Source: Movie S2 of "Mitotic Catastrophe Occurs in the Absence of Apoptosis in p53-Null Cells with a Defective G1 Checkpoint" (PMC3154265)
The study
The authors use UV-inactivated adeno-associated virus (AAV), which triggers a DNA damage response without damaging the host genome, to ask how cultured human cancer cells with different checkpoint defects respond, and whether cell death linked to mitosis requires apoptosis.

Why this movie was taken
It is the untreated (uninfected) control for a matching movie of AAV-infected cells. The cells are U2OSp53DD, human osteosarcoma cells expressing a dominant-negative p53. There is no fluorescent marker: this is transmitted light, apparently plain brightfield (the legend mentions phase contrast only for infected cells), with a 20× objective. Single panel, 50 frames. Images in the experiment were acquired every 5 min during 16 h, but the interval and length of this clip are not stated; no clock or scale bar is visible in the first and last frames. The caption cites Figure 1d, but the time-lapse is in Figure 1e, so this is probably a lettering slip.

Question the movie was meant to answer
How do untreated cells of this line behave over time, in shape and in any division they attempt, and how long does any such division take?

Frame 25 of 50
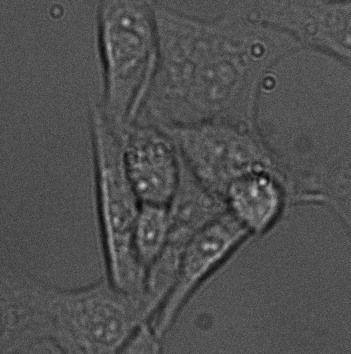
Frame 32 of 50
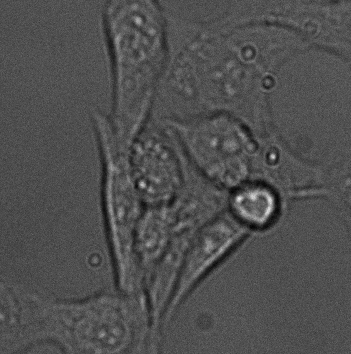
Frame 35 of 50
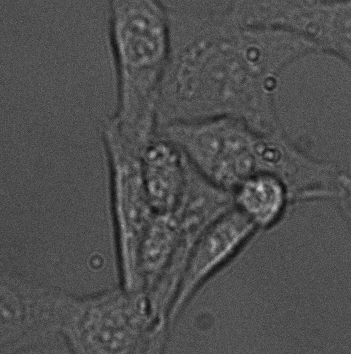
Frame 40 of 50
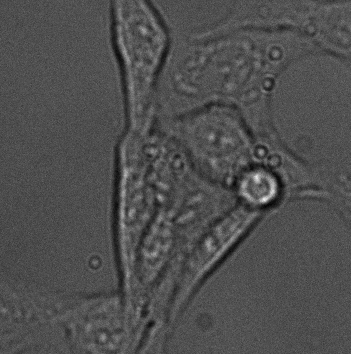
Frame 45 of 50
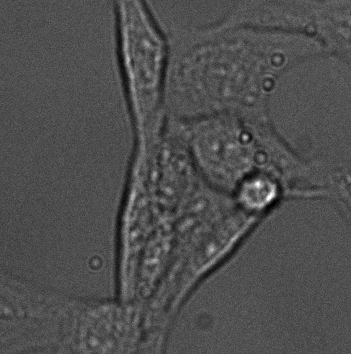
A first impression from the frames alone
An untreated cell rounds like a mitotic cell, keeps a nucleolus-like spot and never divides. The frames show this cell thick-edged at frames 1-4, flat at about frames 7-19, contracting from 21-22, near-spherical by 30, smaller by 38-40, briefly lobed or angular at 42-43, and lopsided with a fading rim by 48-50. No plate or furrow appears, and a bright eccentric spot is present before, during most of and after rounding. The established point is that nucleoli normally disperse by prometaphase. I infer a slow contract-spread-contract cycle of an interphase cell, or early detachment or death, in p53-defective cells without virus. This matters for the study: rounding alone would count this cell as a long failed mitosis, a false positive when scoring infected cells.

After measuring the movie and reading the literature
A neighbour cell rounds up without dividing
In the uninfected control, one cell next to the dividing one balls up for about two hours without dividing in view, and the paper's own figure, which runs two hours longer than the movie, suggests that it then flattens again.

The tests that would decide this case, a DNA or nucleolar marker and frames after the movie ends, do not exist for this cell, and all that follows rests on 1 cell in 1 untreated movie.

The movie was meant to show a normal division, and it does: one cell rounds, furrows at frame 10 and leaves two daughters. A neighbour at the right corner rounds later and does not divide in view. That observation holds. The neighbour is flat in about frames 6-20, draws in from 21-23, carries a nearly complete dark rim in 25-49 and is lopsided by 50. Flat neighbours do not change, so focus does not explain it.

It resembles the mitotic cell but is not its equal. The mitotic outline is 3031-3163 px; the neighbour's is 1884 px at frame 30 and 1316 at frame 48. No plate or furrow appears in frames 21-50. A bright spot present in the flat cell can be followed through rounding, with waypoints set by eye before frame 26. It is the brightest interior maximum at one place in 21 of 26 frames, against 3 of 7 for the mitotic cell, and its position scatters less. Against this, a looser test scores the mitotic cell 7 of 7, and the candidate's score falls to 4-5 of 7 in late windows. The spot fits a nucleolus but does not prove one.

The first reader left open a contract-spread cycle or early death. Figure 1e runs to 06:00 and its panels match the movie at 5 min per frame. At 04:00 the cell is a lopsided ball; at 04:40 an elongated body lies along the same edge; later only flat cytoplasm remains there. This favours contraction and re-spreading, at about 70%. Loss of a dying cell in the 40 min gap, or mitotic exit without division, is not excluded. The cause is untested.

The warning about scoring by shape is fair in principle but weak here: about 2 h is much shorter than the 12.5 h average reported for infected cells, and the paper also relies on multipolar spindles and centrosome counts. Movie S1 (phase contrast, infected) and Figure S1 (fixed cells) cannot test it.

The event is visible but unremarked in Figure 1e. Interphase rounding that superficially resembles mitotic rounding is described in PMC10165398, and published label-free scoring uses rounding and/or nucleolar loss (PMC6838936). What remains is one new example of a known behaviour.

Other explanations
1. Detachment or death with removal between 04:00 and 04:40 (about 15%). For: outline shrinks by about 40%, lobed edge at frames 42-43. Against: no sustained blebbing or fragments; elongated body at the same place at 04:40. Not tested: no death marker.
2. Mitotic entry with arrest and exit without division (about 12%). For: round, dark rim, about 2 h. Against: smaller outline, persistent spot, no plate, whereas a band-like structure is visible in the dividing cell. Not tested: no DNA marker.
3. Overlap with neighbours making the outline look smaller (about 3% as sole cause). For: lopsided at 48-50. Against: rim nearly complete for about 24 frames.
4. Focus or display artefact (under 1%): flat neighbours unchanged.

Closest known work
PMC10165398 (opened) is nearest: interphase cells can round up, including after loss of substrate or neighbours, in a way that superficially resembles mitotic rounding, and can re-spread when plated again. Differs: HeLa cells, enzyme-induced detachment, molecular markers. What is left as new is only one apparently spontaneous example in an untreated U2OSp53DD control.
PMC6838936 (opened): label-free scoring protocol that takes loss of envelope, loss of nucleoli and/or rounding as mitotic entry; does not describe this event in the passages read.
PMC10551030 (opened): annotated label-free movies of U2OS, HeLa and RPE-1; mitosis by rounding plus chromosome condensation, death by blebbing and shrinkage; no class for rounded interphase cells in the passages read.
PMC3154265 (source, opened): pictures the event without comment. Its reference 29 was not found by search and not read.

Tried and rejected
An unconstrained nearest-maximum spot tracker drifted to other texture, and a global-path linker jumped to the refractile beads in frames 11-24; waypoints set by eye were needed. The first rim tracer failed on the flat phase in frames 14-23, so no area is claimed there. The spot-persistence test separates candidate from mitotic cell for the single brightest maximum, but not for the top two, and only weakly in windows starting at frames 39-44, so it is not offered as proof of a nucleolus. Movie S1 shows an infected cell rounding around frames 49-52 with a dark central body; phase-contrast halos prevent judging its nucleus, so no claim is made.

